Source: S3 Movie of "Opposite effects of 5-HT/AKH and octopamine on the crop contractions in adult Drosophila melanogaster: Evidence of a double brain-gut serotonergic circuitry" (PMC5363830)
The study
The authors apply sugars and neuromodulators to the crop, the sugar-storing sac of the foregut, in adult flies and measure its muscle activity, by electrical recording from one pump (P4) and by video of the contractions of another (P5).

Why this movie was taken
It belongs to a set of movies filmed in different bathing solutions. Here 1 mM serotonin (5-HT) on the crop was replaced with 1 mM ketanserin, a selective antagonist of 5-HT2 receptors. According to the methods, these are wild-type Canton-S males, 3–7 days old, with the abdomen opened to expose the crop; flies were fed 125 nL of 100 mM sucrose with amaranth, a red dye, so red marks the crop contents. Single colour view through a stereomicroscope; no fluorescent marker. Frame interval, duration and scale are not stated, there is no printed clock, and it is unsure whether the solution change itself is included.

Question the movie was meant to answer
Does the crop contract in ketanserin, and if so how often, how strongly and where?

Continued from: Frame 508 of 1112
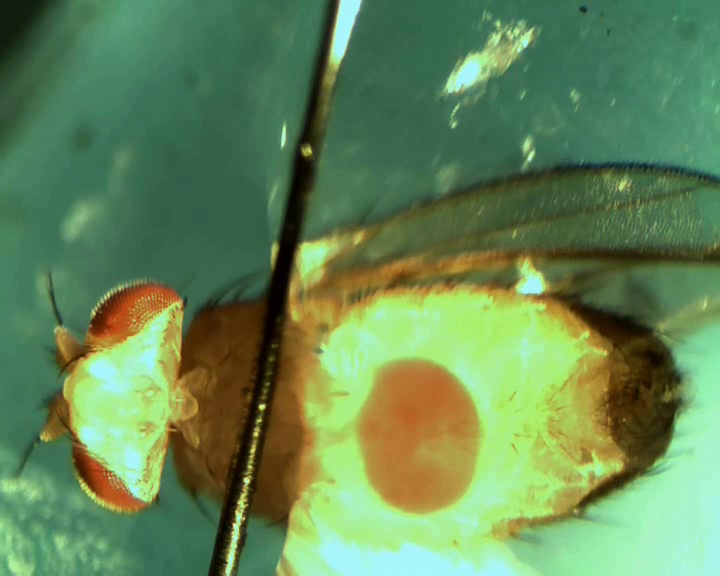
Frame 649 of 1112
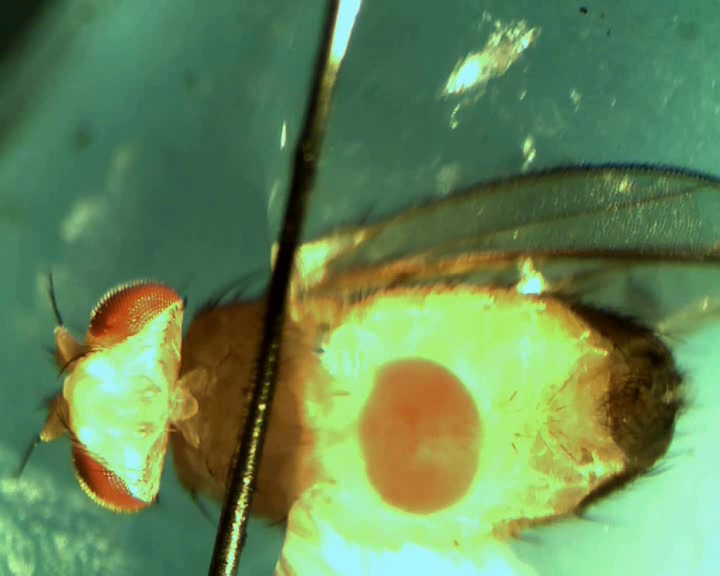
The crop remains quiet, roughly doubling the calm seen after the probable bath exchange. The sac keeps the same smooth oval outline and mild thorax-facing angle; no dent forms on either flank or at the rear, wing-facing shoulder. The dyed area is steady to well under 1%, so the muscle is storing sucrose without visible emptying. Squeezes of the former size would be obvious, so they have stopped rather than become rare.

The head, by contrast, stays rhythmic: its front bulges forward near frames 521, 559, 595 and 625, about every 35 frames, and retracts between, suggesting a repeated proboscis movement or haemolymph pulse. The crop does not deform with any bulge, further separating the two movements.

In other work, a fly 5-HT2 receptor, 5-HT2B, raises intracellular calcium when expressed in cultured cells, but ketanserin did not block it there (PMC5425475). If receptor block quietens the crop muscle or its nerves here, the other subtype, 5-HT2A, is therefore the likelier target, unless 1 mM acts more broadly. Serotonin removal alone would also fit.

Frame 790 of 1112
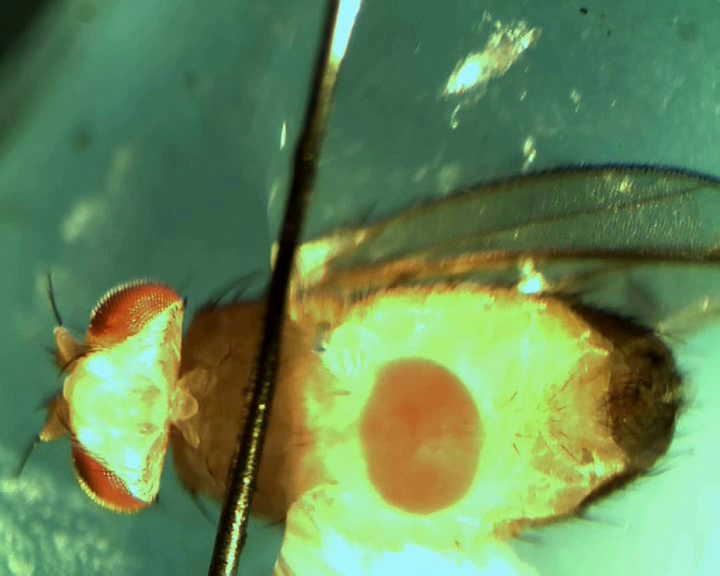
The crop stays quiet and full, its muscle lattice still producing no visible squeeze, so the calm has now lasted more than 400 frames since the probable bath exchange. The sac keeps the same smooth oval outline and mild thorax-facing angle, both flanks and the rear, wing-facing shoulder stay rounded, and the dyed area is constant, so sucrose remains stored. In serotonin, about ten full squeeze cycles would have fitted into this time.

The front of the head bulges forward near frames 661, 699, 737 and 775, a steady rhythm of about 38 frames, without deforming the crop. The fly's head muscles or haemolymph pumping therefore still work, making the loss of activity selective for the crop rather than general.

Persistent calm fits sustained 5-HT2 blockade. Loss of serotonin alone might not be enough: in the companion basal movie, without added serotonin, a crop squeezes in bouts about every 40 frames, with pauses of only about 200 frames. The companion serotonin movie, however, opens with more than 200 basal frames without a clear squeeze, so individual variation could explain part of the difference.

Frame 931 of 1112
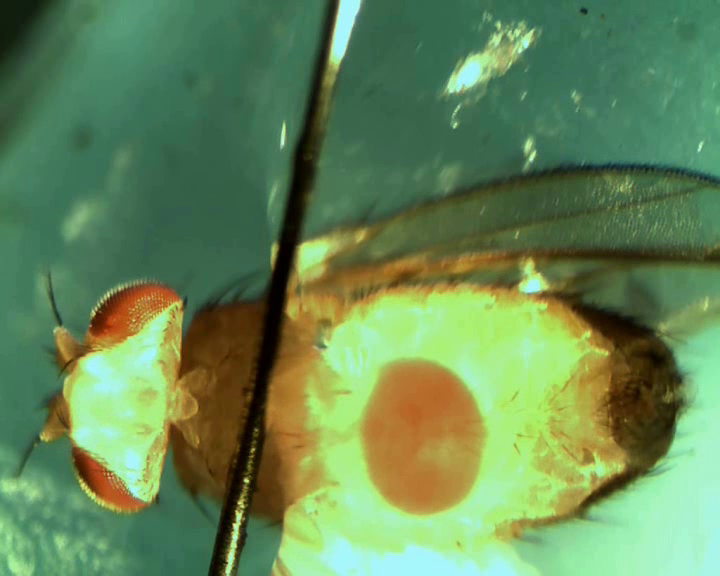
The crop remains quiet and full, extending the calm to more than 550 frames since the probable bath exchange. The sac keeps its smooth oval outline and mild thorax-facing angle, with no dent on either flank or at the rear, wing-facing shoulder. The dyed area holds steady, so sucrose is still being stored, and there is no sign of recovery from whatever quietened the muscle. By frame 931 the crop sits very slightly farther from the thorax, the end of a slow creep since the exchange, and the tissue at the thorax–abdomen border looks different. The sac's shape is essentially unchanged, so it was probably carried passively by body movement or settling liquid.

The front of the head bulges near frames 811, 847, 883 and 921 and retracts between them, again without denting the crop. This rhythm of about 36 frames is as regular as before, so general failure is unlikely, but 5-HT2 blockade and loss of serotonin remain inseparable.

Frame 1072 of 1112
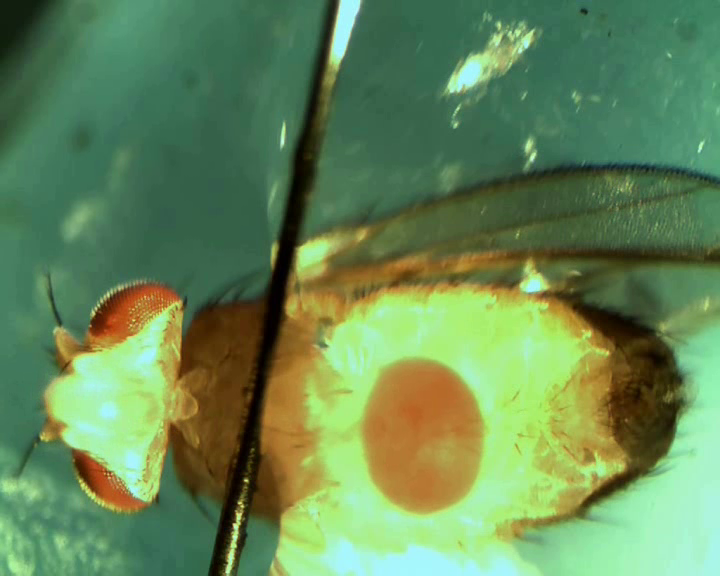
The crop stays quiet and full, so its calm has now lasted about 700 frames since the probable bath exchange, roughly twice the length of the active period before it. The sac stays a smooth oval with no dent on either flank or at the rear, wing-facing shoulder, and the dyed area shows no loss, so sucrose is still being stored. The only new movement is slight: near frames 972, 1020 and 1050 the thorax-facing edge beside the probable duct shifts outward by a few per cent of the sac's radius and then settles. This could be passive tugging by nearby tissue or weak activity near the duct, but it is far smaller than the earlier squeezes and does not travel around the sac.

The front of the head bulges near frames 953, 993, 1029 and 1067, about every 38 frames, and is drawn back in between. The crop's flanks do not deform with any bulge, so the quieting still looks selective. Sustained 5-HT2 blockade fits, but loss of serotonin, or another effect of 1 mM ketanserin, remains possible.

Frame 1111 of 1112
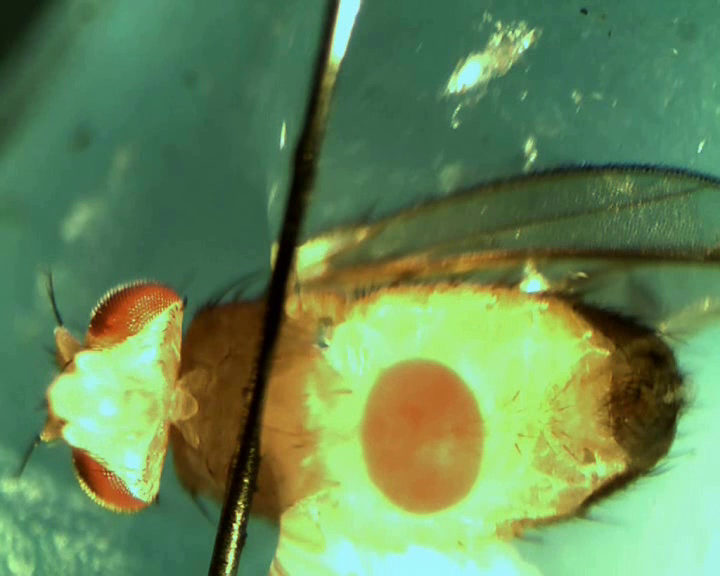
The crop ends the movie quiet and full. No squeeze appears on either flank: the rear, wing-facing shoulder stays rounded and the dyed area is steady, so the muscle lattice is neither visibly squeezing the sucrose nor emptying it. Earlier squeezes followed one another closely enough that at least one should have fallen in this stretch. Another slight outward shift of the thorax-facing edge, a few per cent of the sac's radius, comes near frame 1100; it resembles the small shifts seen shortly before and is not a contraction of the flanks.

The front of the head draws back by frame 1085, stays back through 1098, then bulges forward again by 1111, in step with its rhythm of about 36 to 40 frames. Head muscles or haemolymph pumping therefore remain active while the crop rests.

Squeezing in the probable serotonin period and lasting quiet after the bath exchange fit a need for 5-HT2 signalling in crop muscle or its nerves. Without a serotonin-to-saline swap or a washout, loss of serotonin or an off-target ketanserin effect cannot be excluded.

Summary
The crop is a blind sac that stores sugar. Its muscle lattice squeezes the contents, while pumps and valves along the duct are known to control outflow. Early on, probably in serotonin as the opening caption suggests, the two flanks of the crop squeezed in alternation, with about eight full cycles in frames 1–340, one every 40 frames or so. Dents reached 12–28% of the sac's radius and often travelled: in at least four cycles (27–55, 103–133, 185–213 and 305–339) they ran from the flank away from the wing around the rear to the wing-facing flank. Around 277–299 one ran the other way along the wing-facing flank. These squeezes moved dyed sucrose within the sac without visible emptying.

A presumed pipette or wick came and went between about frames 275 and 364. It covered the crop at 344–351, while the wing-facing flank was still squeezed, probably as the bath was exchanged. Afterwards the sac filled out into a steady oval over about 50 frames and showed no squeeze to the end at 1111, staying full. The front of the head kept bulging and retracting about every 36 frames, so the fly had not failed generally. Serotonin signalling probably sustains the squeezing through crop muscle, its nerves, or both.

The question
Answered for this fly, though not for the mechanism. In the solution that is probably ketanserin, the crop did not visibly contract: from about frame 395 to 1111 the outline varied, apart from slow drift, by under 1% of its radius, so observed frequency and strength were zero and no contracting site could be located. The only movements were shifts of a few per cent at the thorax-facing edge near frames 972, 1020, 1050 and 1100. Before the exchange the same outline showed about 16 flank squeezes in 340 frames. No rate per minute can be given without the frame interval. The companion basal movie shows about 21 flank squeezes in 1,123 frames, in bouts with pauses of about 200 frames, so the quiet in ketanserin outlasts those pauses and goes beyond a simple return to that baseline. But the companion serotonin movie begins with more than 200 basal frames without a clear squeeze, and there is no serotonin-to-saline swap or washout, so the quiet cannot be assigned specifically to 5-HT2 blockade. In cultured cells ketanserin did not block fly 5-HT2B (PMC5425475), so 5-HT2A would be the likelier target if receptor block is responsible.

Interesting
1. In serotonin the squeeze often travels around the sac, usually the same way but at least once reversed. This suggests that activity spreads from fibre to fibre through the lattice rather than arising at one fixed spot. Confidence is high for alternation of the flanks and moderate for propagation, since one view hides the deep side and images are repeated. Calcium imaging of crop muscle from several angles, with nerve activity blocked, would test whether the muscle itself conducts.

2. The head kept its rhythm while the crop was still, with bulges near frames 883, 953 and 1067 that left the crop's flanks undeformed. Control of the crop may be separable from that of the proboscis or haemolymph pumping. Confidence is high that head bulges do not deform the crop and that the head rhythm survives without crop squeezing, but low about what drives the head. Before the exchange the two ran at different paces (about 32 and 40 frames), and no significant locking was found, with few cycles to judge from. Simultaneous side-view filming and recording from proboscis muscles, with ketanserin applied only to the crop, would help.

3. Vigorous squeezing caused no visible emptying. Serotonin may mix crop contents unless the duct pumps and valves also open. Confidence is low to moderate, because one view cannot measure volume. Tracking dye in the duct and midgut while recording P4 and P5 together would test this.

